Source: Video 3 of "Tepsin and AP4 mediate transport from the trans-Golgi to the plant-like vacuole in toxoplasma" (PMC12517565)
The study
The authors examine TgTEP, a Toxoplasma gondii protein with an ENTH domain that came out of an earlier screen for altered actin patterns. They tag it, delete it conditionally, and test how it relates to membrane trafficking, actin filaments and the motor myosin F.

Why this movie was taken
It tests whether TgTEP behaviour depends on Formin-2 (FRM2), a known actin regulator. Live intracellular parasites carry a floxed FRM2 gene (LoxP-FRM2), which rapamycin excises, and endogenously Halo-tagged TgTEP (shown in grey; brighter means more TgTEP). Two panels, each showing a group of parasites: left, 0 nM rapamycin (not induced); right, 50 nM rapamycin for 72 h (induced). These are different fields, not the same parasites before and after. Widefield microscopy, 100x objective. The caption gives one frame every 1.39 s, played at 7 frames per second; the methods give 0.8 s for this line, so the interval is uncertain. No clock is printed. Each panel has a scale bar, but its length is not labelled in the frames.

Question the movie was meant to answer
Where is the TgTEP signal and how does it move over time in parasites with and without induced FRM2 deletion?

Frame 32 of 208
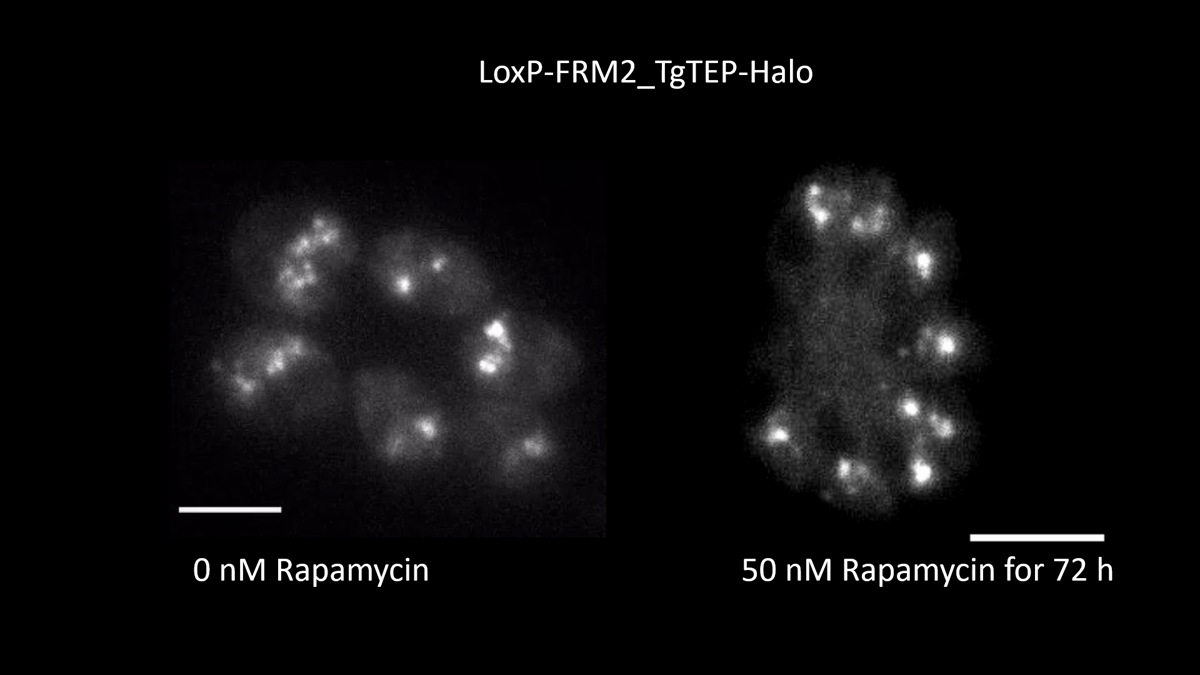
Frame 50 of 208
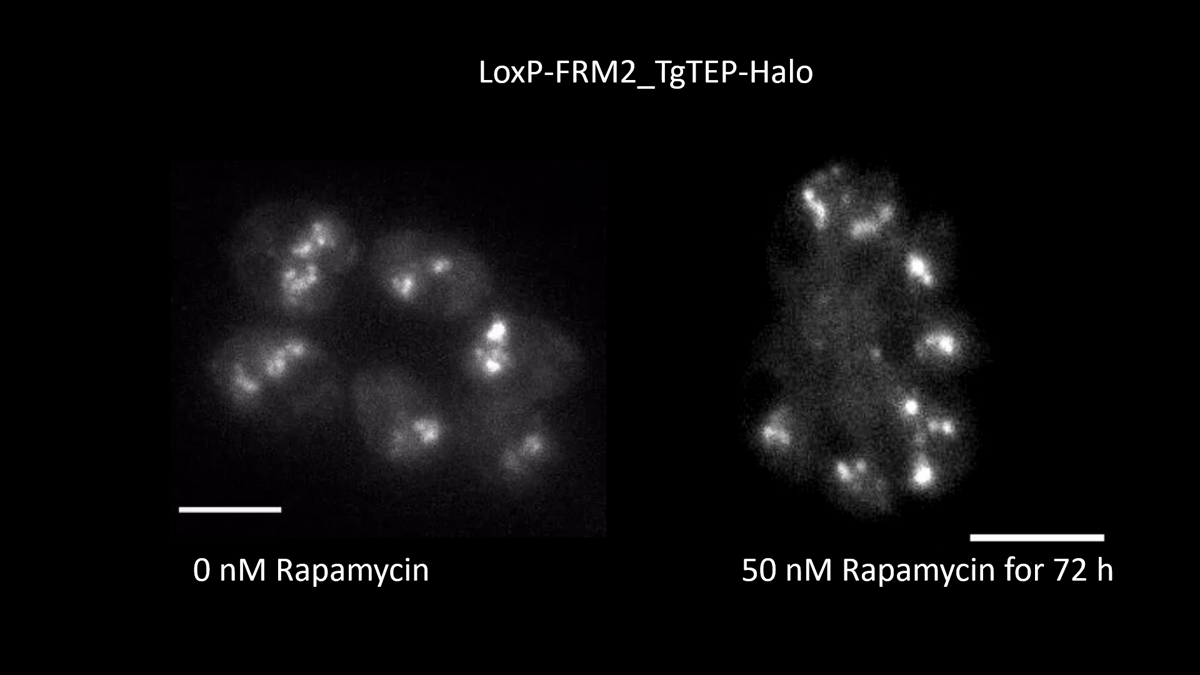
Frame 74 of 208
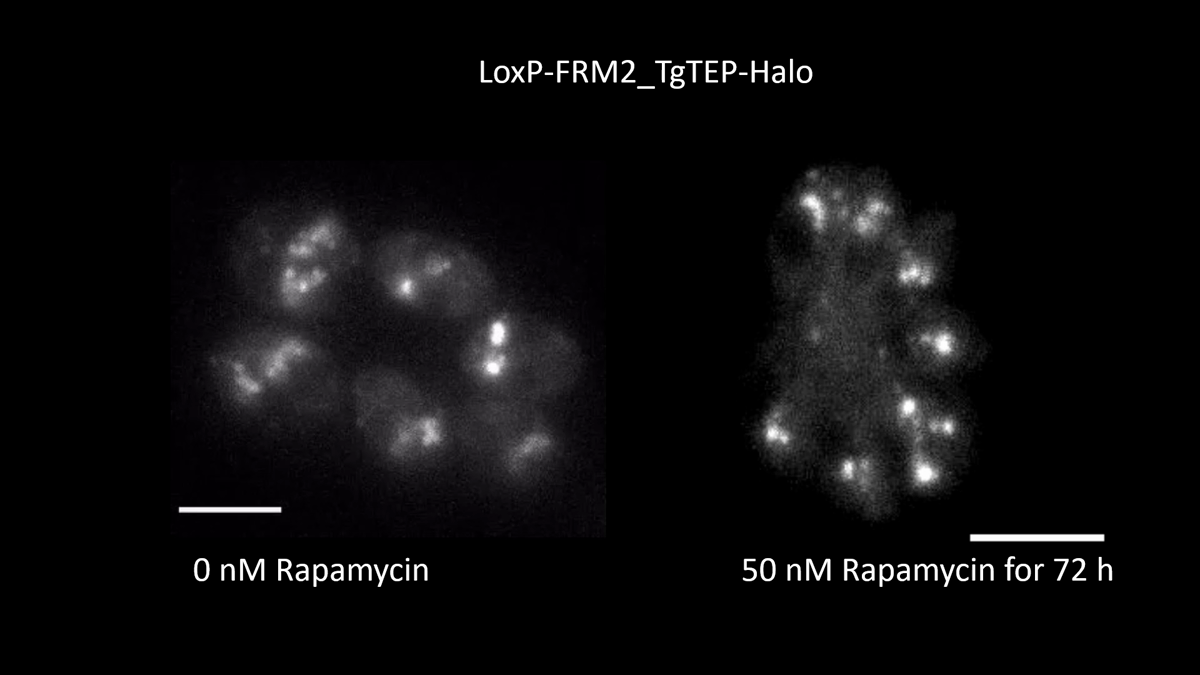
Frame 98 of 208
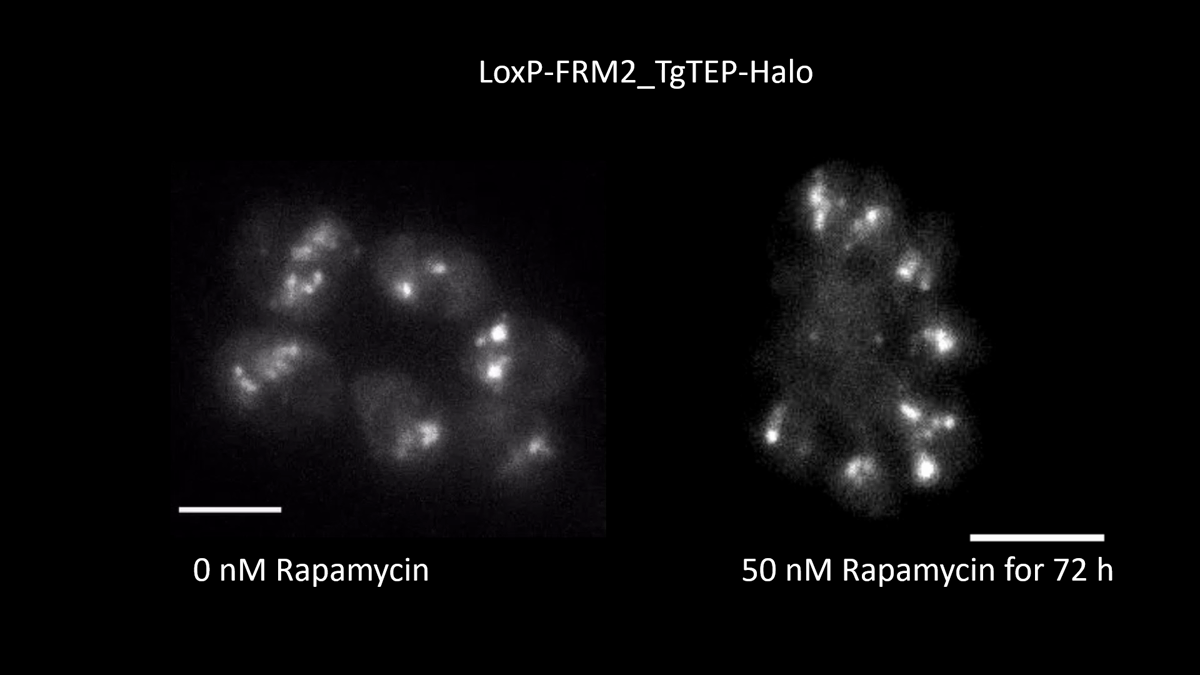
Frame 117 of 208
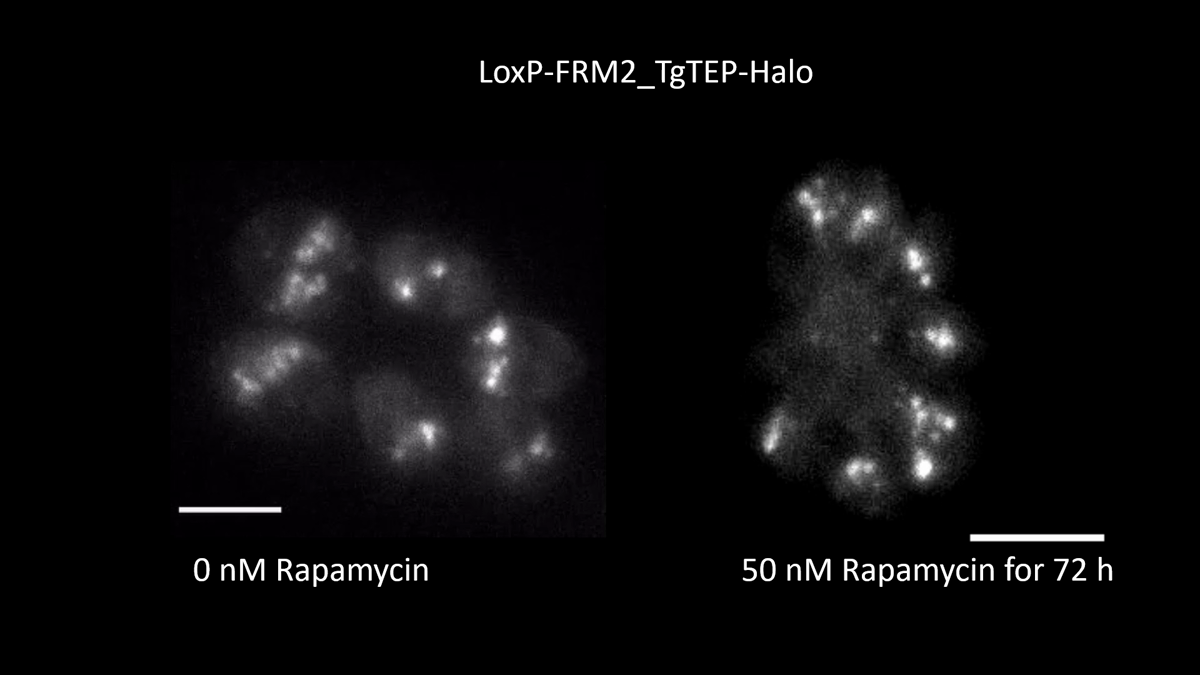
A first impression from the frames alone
A possible carrier leaves a tubule-like process after induction and settles in the group's interior, level with an existing speck. Seen: a curved TgTEP-positive process points inward near frames 38-41 with a dim speck just beyond its tip. By frames 44-46 a speck lies farther inward, and a similar speck stays in that area. By about frames 86-98 it sits nearly level with the left inner speck, and the two remain a separated pair through the late frames. Inference: this could be release from a tubule tip followed by capture at a basal or central site, such as the residual body or a cell-cell connection. If excision worked, release and a short inward displacement would not strictly need FRM2. The summary treats the inner specks only as lingering material and does not link one to a possible source and endpoint. Identity across the jump is not secure, because the speck is dim and sampling is coarse.

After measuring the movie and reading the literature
A TgTEP speck may hop inward and linger
In one group of Toxoplasma parasites treated to delete the actin regulator Formin-2, a small dot of the trafficking protein TgTEP seems to jump inward once and linger, but the dot was there before the arm thought to have released it, and inner dots also occur in untreated parasites.

Identity across the jump, the compartment reached and Formin-2 loss in this vacuole cannot be tested here, and a chance test of the jump gave no support. What follows is one event in one vacuole.

The first reader proposed that a TgTEP carrier left a tubule, moved inward and was captured beside an older speck. The movie has only 34 distinct images, each repeated about six times. In one image, shown as frames 38-43, the middle-right cluster extends a curved arm with a dim speck beyond its tip. In the next image a speck lies 22 px further in, about 0.84 um if the bar is 5 um. It stays near there for 14 images. Noise and drift do not explain it: sign-inverted images gave no detections against 80 real ones, and drift is small.

The proposed source fails. The speck is clearly present at frames 26 and 32, before the arm. The proposed endpoint is weak too: the speck later moves inward, its separation from the left speck falling from 69 to 31 px, and then partly returns.

Whether the jump is one object is less certain than I first wrote. For it, the old position goes dark in the very image where the new one lights up, having shown nothing in seven earlier images. Against it, 33 of 76 interior detections have no predecessor, pairing a loss with a nearby appearance is no commoner than in shuffled time (1 of 29 against a mean of 1.7), and the speck brightens across the jump. The detector masked several bright positions, so this test is blunt. I put one carrier at about 55% and a swap of two specks at about 35%.

Inner specks are not peculiar to treated parasites. Video 1, untreated, has them in 28 of 59 frames, against 1 in inverted images, and Fig. 8D shows them with and without rapamycin. I did not track a hop and dwell there. The authors report that TgTEP vesicles reach the residual body and move only slightly less without Formin-2, though in review they also agreed that most stay at the anterior pole.

Earlier work makes inner movement unsurprising: Formin-2 loss spares residual-body actin, which depends on Formin-3, and other vesicles travel there. Budding from tubule tips is described for Rab6, the nearest known result. Mechanism remains untested. What is left as new is one possible inward step with a dwell.

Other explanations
1. Two different specks, one leaving focus as another enters (about 35%). For: frequent births and losses, shuffled pairing does as well, brightness change. Against: exact coincidence at the two positions.

2. Release from the tip of the frame-38 arm (about 5%). For: at u6 the speck lies beyond the tip. Against: it is nearly in the same place at u4 and u5, which meets the first reader's own refutation test. Earlier shedding near u3-u4 is possible but not seen.

3. Noise, drift or compression (under 3%). Against: 0 inverted detections; drift far below the jump.

Separate question, stable capture at a fixed central site (about 10%). For: near-constant x for 14 images. Against: later movement inward and partly back; no marker.

Incomplete FRM2 excision cannot be tested here and would remove any link to FRM2.

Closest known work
Nearest: PMC7880465 (opened by passages): Rab6 vesicles bud from tips of tubules of a post-Golgi compartment and move both ways on F-actin. Differs: Rab6, no FRM2 deletion.

PMC6688858 (opened by passages): FRM2 loss removes the juxtanuclear actin centre but leaves residual-body and intravacuolar F-actin. No TgTEP.

PMC6372287 (opened by passages): FRM2-KO keeps cell-cell diffusion; FRM3 supports it. No TgTEP.

PMC6744512 and PMC5375643, opened by passages: vesicles move through and are stored at the residual body. MIC2 and GAPM1a, not TgTEP.

Source PMC12517565: TgTEP reaches the residual body and motility is little changed without FRM2.

Left as new: only one possible inward step with a dwell in one rapamycin-treated vacuole.

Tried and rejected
Release from the frame-38 arm: the speck comes first. A fixed two-speck endpoint: separation changes from 69 to 31 px. Drift: too small. Automatic linking with a shuffled control: no support above chance (1 of 29 against mean 1.7). Panel comparison of speck counts (4.1 left, 3.0 right per image): areas, geometry and background differ, so no FRM2 conclusion. An earlier left-panel count was cropped and discarded. Video 1 at 5 SD gave 39 frames but 15 inverted ones, so only the 6 SD count is kept.

